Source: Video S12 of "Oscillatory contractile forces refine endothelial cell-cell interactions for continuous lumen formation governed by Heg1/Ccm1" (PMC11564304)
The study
The authors film living, anaesthetised zebrafish embryos while the dorsal longitudinal anastomotic vessel (DLAV) forms, as neighbouring vessel sprouts meet and join. They compare wild-type embryos with mutants in genes related to cerebral cavernous malformation, and ask how cell-cell junctions and the lumen are shaped.

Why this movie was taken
It follows endothelial junctions in a heg1 mutant embryo, starting from 33 hours post-fertilization. Heg1 is a transmembrane protein that binds Krit1; these mutants are known to lack blood flow. Green is Cdh5-Venus (VE-cadherin), which marks endothelial cell-cell junctions. Single panel, confocal live imaging, 141 frames. The printed clock runs from 00:00 to 130:40, read here as minutes:seconds (about 56 s per frame; the unit is not stated). No scale bar is visible. No cell or structure is labelled.

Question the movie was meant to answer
In a heg1 mutant, what happens over time to the shape and arrangement of the endothelial junctions and the spaces they outline?

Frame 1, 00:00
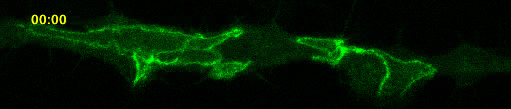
The dorsal longitudinal anastomotic vessel is being assembled here from endothelial cells of neighbouring segmental sprouts, which meet along the back of the embryo and join into one tube. In wild-type embryos, VE-cadherin gathers where two cells touch and the contact opens into a ring around a new apical (luminal) surface (PMC11550478). The rings start separate, with single-cell stretches between them, then lengthen along the vessel until they connect (PMC6119192). Heg1 and its partner Krit1 act at these junctions, and their loss is reported to leave junctions zigzagged or contorted (PMC11550478). Without Heg1 there is also no blood flow, so this movie cannot by itself separate a direct junctional defect from lost flow.

At the start, VE-cadherin outlines two junctional networks, one long and one shorter, with only faint, diffuse signal between them, probably one cell body spanning both. Such a gap is normal at this stage. The long network is already divided: an oblique border closes off one large outlined area from a narrow compartment at its forked end, with a middle compartment below the fork and a small, dark-centred loop beside its ventral contact. Junctions extending ventrally from each network probably mark where segmental vessels join. Beside the fork, one contact is a broad, mottled patch, perhaps overlapping membranes. Outlines alone do not show whether these spaces are open lumen.

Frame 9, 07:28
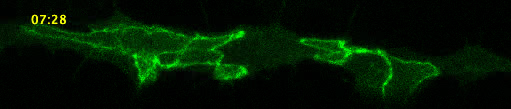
The mutant cells are actively remodelling their junctions, even without Heg1 or flow, but the two networks have not joined. The broad VE-cadherin patch at the end of the long network loses its pointed tip by about 02:48, then rounds into an oval whose edge is brighter than its middle. This fits a spread contact sorting its cadherin to the perimeter, the usual route to a junctional ring, although the centre still holds signal and an open lumen cannot be inferred. Actomyosin tension probably pulls in the tip and rounds the edge. The neighbouring forked contact compacts into a bright end, while the junction linking it to the patch becomes sharper and more angular.

Elsewhere, the narrow ventral contact of the long network widens into a mottled triangle, suggesting increasing membrane overlap, and the shorter network's lower branch becomes a clearer loop. The faint cell body between the networks still shows no junction crossing it, so remodelling is so far local.

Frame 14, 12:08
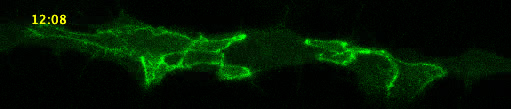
The mutant cells are mainly tightening and reshaping contacts they already have, with the two networks still apart. At the ventral contact of the long network, VE-cadherin gathers into one straight, sharp edge while the interior stays mottled, and the triangle keeps its size. A straight junction probably bears more tension, but the signal inside suggests that overlapping membranes have not resolved into a clean ring.

The small loop next to it is remodelled gradually: its far wall becomes steeper and more distinct, and the loop ends up shorter along the vessel. One explanation is that neighbouring cells shift along their shared border; actomyosin contraction is another. Nothing here shows a lumen expanding.

The junction leading to the oval patch loses its kink and straightens, also consistent with tension. The patch keeps its bright rim and filled centre, so it has not clearly progressed towards an open ring, and no junction yet crosses the intervening faint cell body.

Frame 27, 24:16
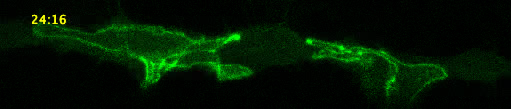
The mutant cells are closing the small, dark-centred loop beside the ventral contact. Its outlined area holds until about 15:00, then falls to less than a third by 24:16 while VE-cadherin signal rises inside, so a previously clear space is being lost. The large outlined area behaves differently: it deepens somewhat next to the ventral contact.

The earlier ring interpretation of the oval patch now looks weaker. From about 14:00 the patch grows a pointed tip along the vessel, loses its bright distal rim and ends as a more evenly filled wedge. That fits a mobile membrane overlap. In wild-type embryos, junction-based lamellipodia filled with VE-cadherin form in this position, at ring ends, and point along the vessel (PMC6119192), so the tip may be one of these.

The junction linking this patch to the forked contact stays distinct at first, then bows and fades after about 20:32, so this border is probably losing cadherin or tension, or tilting out of focus. Meanwhile the fork's end compacts into a thick, bright cluster that draws back slightly. In the shorter network, the loop flattens into closely spaced, irregular strands and its strong junction near the branch point dims. The two networks remain separate.

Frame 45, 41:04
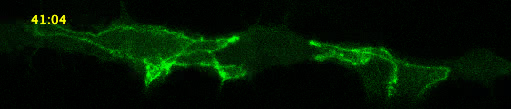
The mutant cells are condensing their ventral contact instead of opening it. In the long network, the small loop beside the triangle closes by about 30 minutes, and its borders merge with the triangle into one bright VE-cadherin mesh. A second sharp edge appears by 32:40, but strands still fill the interior, and the small dark gaps between them keep changing. This suggests membranes overlapping and folding as the contact shrinks, probably under actomyosin pull, without a stable apical space being cleared.

The wedge-shaped patch also retracts: its tip blunts, it shortens, and by 41:04 it is ragged, with a short ventral spike. The junction linking it to the fork becomes distinct again by 27:04, so the earlier fading was temporary, not lasting cadherin loss. The fork's bright end thins out.

In the shorter network, the flattened strands regroup into a small loop near the branch point. The faint cell body extends fine dorsal protrusions, but still no junction crosses it.

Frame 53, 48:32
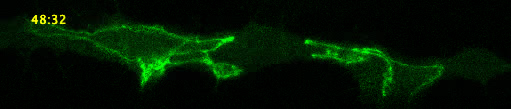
The mutant cells are still remodelling locally, and the large outlined area of the long network changes in opposite ways along its length. At its far end, the two long junctions draw together from about 45:44 to roughly half their starting separation, giving the outline a pinched neck. Next to the ventral contact, the same outline has deepened by about two fifths since the start. The cells at the neck are probably shifting along each other, although a tilt in depth could contribute. This is a change of shape, not a general narrowing.

In the ventral contact, VE-cadherin is redistributed rather than lost: the long sharp edge breaks up and the mesh condenses into a narrow ventral limb and a dense mass, with no stable clear space inside.

The ragged patch regains a bright closed rim by 47:36 and loses most of its spike, but its interior stays mottled. This second rounding supports reversible remodelling rather than steady ring opening.

In the shorter network, two strands separate more clearly toward the faint cell body, and the ventral branch sharpens into a more continuous junction. The distance between networks is essentially unchanged over this interval, and no junction bridges it.

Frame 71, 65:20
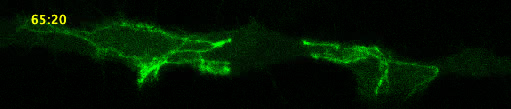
The mutant cells are pulling the mottled patch back toward the long network, so this contact is shortening instead of bridging the gap. From about 54:08 its free end gradually retracts until it lies level with the fork's tip, and the oval becomes a squarer block with VE-cadherin concentrated at the blunt distal edge by 62:32. Mostly through this retreat, the junction-free stretch is now about one and a half times as long as at 00:00. Actomyosin contraction probably draws in the overlapping membranes. The interior is still filled, again arguing against a stable ring. The short border linking patch to fork weakens at 65:20, but similar fading reversed earlier.

Between the ventral contact and the fork, a patchy inner border becomes a continuous, straight junction, most clearly at 65:20. This suggests cadherin is being consolidated along a tensed edge. The middle compartment below it has shrunk to little more than half its starting area. The ventral contact stays a dense, spiky mass.

In the shorter network, the two strands persist and outline a longer, mottled loop. The faint cell body sends up a dorsal protrusion around 56:56, but no junction crosses it.

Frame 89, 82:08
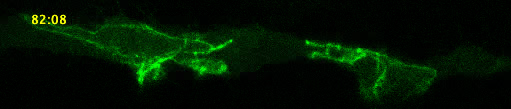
The mutant cells are collapsing the middle compartment between the fork and the ventral contact. Its lower and upper borders close together, it falls to about a third of its 00:00 area by about 80:00, and its ventral border fades as the patch's inner end comes to lie against the ventral contact. Above it, the narrow fork compartment persists. The oblique border that has closed it since the start sharpens from about 73:44 and swings upright by 81:12, probably as neighbouring cells slide along it.

The mottled patch repeats its cycle: VE-cadherin concentrates at its rim around 73:44–76:32, then breaks into clumps at both ends by 82:08, with the centre never clearing. Its link to the fork nearly disappears by 70:56, then returns thicker and shorter, so this contact is again weakened only temporarily. At the far end of the long network, the pinched junctions separate again, so that narrowing was not a lasting closure.

In the shorter network, the strands and a short new bar enclose a small compartment from about 69:00. VE-cadherin signal inside it falls while the rim stays bright, which fits cadherin being sorted to a perimeter, but does not prove lumen. The ventral junction becomes more irregular. The gap between networks is unchanged.

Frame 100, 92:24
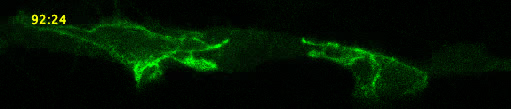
The mutant cells lose enclosures in the long network while keeping one in the shorter network. The mottled patch repeats its cycle more completely: its end clumps spread into a rim with a slightly darker centre by 87:44–88:40, then within about two minutes it collapses into a shorter, densely filled wedge. VE-cadherin is probably concentrated as overlapping membranes are drawn together, although tilting of the contact could add to this. The patch's link to the fork persists and becomes upright and distinct, so the contact shortens without detaching.

The upright border of the fork compartment tilts back to oblique, fades and fragments, so that this long-standing enclosure weakens. Meanwhile the dense ventral contact loosens into a small rounded loop with a dimmer interior by 92:24, perhaps cadherin sorting to the perimeter, but not evidence of lumen.

In the shorter network, the small compartment behind the bar keeps its size and its interior darkens nearly to the level of the faint cell body. It is the clearest rim-and-centre separation so far, although VE-cadherin alone cannot show an apical surface. The network's far corner becomes blunt and retracts modestly. The two networks remain nearly the same distance apart.

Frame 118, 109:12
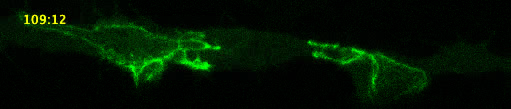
The mutant cells are pulling their facing contacts apart, so the gap between the networks starts to widen again after holding for about half an hour. The earlier widening came mainly from the patch; now the fork leads it. The fork's bright end shortens and thickens from about 98:00, and the shorter network's facing tips also draw back, while both ventral contacts hold position. That argues against whole-vessel drift. Wild-type ring ends normally advance along the vessel (PMC6119192), so this is the opposite movement. Contractile shortening of unanchored junction ends is a probable cause, and the faint cell body still carries no junction across it.

Behind the fork's end, the two arms sharpen and an upright border is distinct again by 106:24–109:12, re-closing the small compartment. A thin extra strand appears on the fork's dorsal side and outlines another narrow space. Neither outline is evidence of lumen. The patch stays filled, flattens and grows a short dorsal spike, while its link to the fork thins.

In the shorter network, the dark-centred compartment persists at about the same size, and the ventral junction straightens as the strand beside it fades, suggesting VE-cadherin consolidates on one border. The long network's small ventral loop narrows and slants rather than expanding.

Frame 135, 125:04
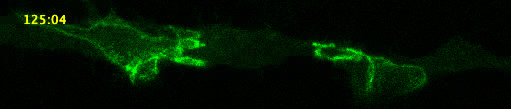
The mutant cells keep shortening their facing contacts, so the gap between the networks widens to more than twice its starting length. The fork's pointed end draws back steadily until it is a blunt, VE-cadherin-rich cap with a short remnant. The shorter network's tips retract only slightly, and the ventral contacts barely move. This again fits contraction of free junction ends, and still no junction crosses the faint cell body.

The fork's compartment shortens and its interior fills with mottled signal, suggesting crowded, overlapping membranes and the loss of this enclosure. Its upright border lines up with the patch's link and the dorsal strand into one vertical junction. The patch loses its dorsal spike by 114:48 and flattens into a filled bar, while the link thickens.

In the shorter network, the dark-centred compartment persists. Its two facing tips become joined by a distinct short junction by about 123:00, which strengthens the compartment's end rather than creating it. The far corner rounds into a smoother, more continuous border. The long network's ventral loop also broadens, so its earlier narrowing was reversible. Both loops fit cadherin sorting to a perimeter, more convincingly in the shorter network, but neither demonstrates lumen.

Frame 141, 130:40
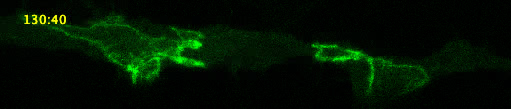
The mutant cells end the movie still remodelling locally, with the two networks unjoined. The fork's cap and the shorter network's tips hold their positions, so the recent retraction has paused. The faint cell body between them still carries no junction across it.

At the fork, the small dim space behind the cap fills and VE-cadherin condenses into a dense, bright end, probably as overlapping membranes are drawn together. In the ventral loop, the straight far wall bows outward and links into a more continuous curved rim by about 128:48, but the lower rim is patchy again by 130:40 and the interior stays mottled. Cadherin sorting to the perimeter is therefore partial at best.

The shorter network's dark-centred compartment is still present, about an hour after it became distinct. Its far corner becomes pointed again from about 126:56, so the earlier rounding was reversible, while its ventral junction stays continuous.

Over the movie, the long network loses its fork, middle and early ventral compartments, its large outlined area changes shape, and the shorter network keeps one small enclosure. The junctions are therefore dynamic, and instability is local rather than universal. Whether missing Heg1, absent flow or both cause this cannot be decided here.

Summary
The dorsal longitudinal anastomotic vessel forms when endothelial cells from neighbouring sprouts join, then slide over one another while separate VE-cadherin rings lengthen until they connect, a process lasting several hours in other embryos (PMC6119192). In this heg1 mutant, one long and one shorter network face each other across a faint, probably single-cell stretch. That gap is normal at first, but here it grows. The patch beside the fork retracts until about 65:20, the gap then holds, and from about 98:00 the fork withdraws, so that the junction-free stretch ends more than twice as long (about 2.4 times) while both ventral contacts move little. Within the long network, compartments outlined from the start are lost one by one: the small ventral loop by about 30:00, the middle compartment mostly by about 80:00, and the fork compartment by 125:04–130:40. The shorter network also contracts, but encloses a small dark-centred compartment from about 69:00 that lasts to the end. Contractility probably drives the shortening, but it was not measured.

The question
The mutant's junctions stay mobile and irregular, and several spaces they outline collapse (compare 00:00, 65:20 and 130:40), instead of merging into a continuous outline. Collapse is not universal: the large outlined area pinches at one end but deepens near its ventral contact, and the shorter network's compartment persists for about an hour. Related work reports contorted heg1 junctions with apical and junctional domains still largely separated (PMC11550478), which fits a fault in shaping and keeping spaces more than in clearing cadherin. In the authors' wild-type movie (Video S6, from 30 hours), a tip-cell contact more than doubles in length over about 70 minutes and the neighbouring gap shortens, the opposite trend. That is one younger embryo. The descriptive question is partly answered, because no luminal marker shows which spaces were open. One mutant embryo without a no-flow control cannot assign the cause to Heg1.

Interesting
First, the facing contacts withdraw while the faint cell body stays continuous and the ventral contacts stay in place. The single-cell stretch is probably lengthening, opposite to the rearrangement that makes a multicellular tube. The widening is clear; this meaning is moderately likely. Mosaic cell labelling, compared with flow-stopped wild-type siblings, would test it.

Second, the patch cycles between rimmed and filled (rims at 47:36 and 87:44–88:40, filled at 24:16 and 92:24). It may be a failed ring, a junction-based lamellipodium, or a contact tilting in depth. The wild-type contact in Video S6 also narrows to a bar and reopens, so cycling alone is not a mutant trait; what differs here is the final retraction. Podocalyxin or ZO-1 imaging with full z-stacks would help.

Third, the shorter network keeps a clear-centred compartment while those of the long network collapse, in the same embryo without flow. Local differences in tension might explain this; confidence is low. Imaging myosin and cutting junctions by laser on both networks would test it.

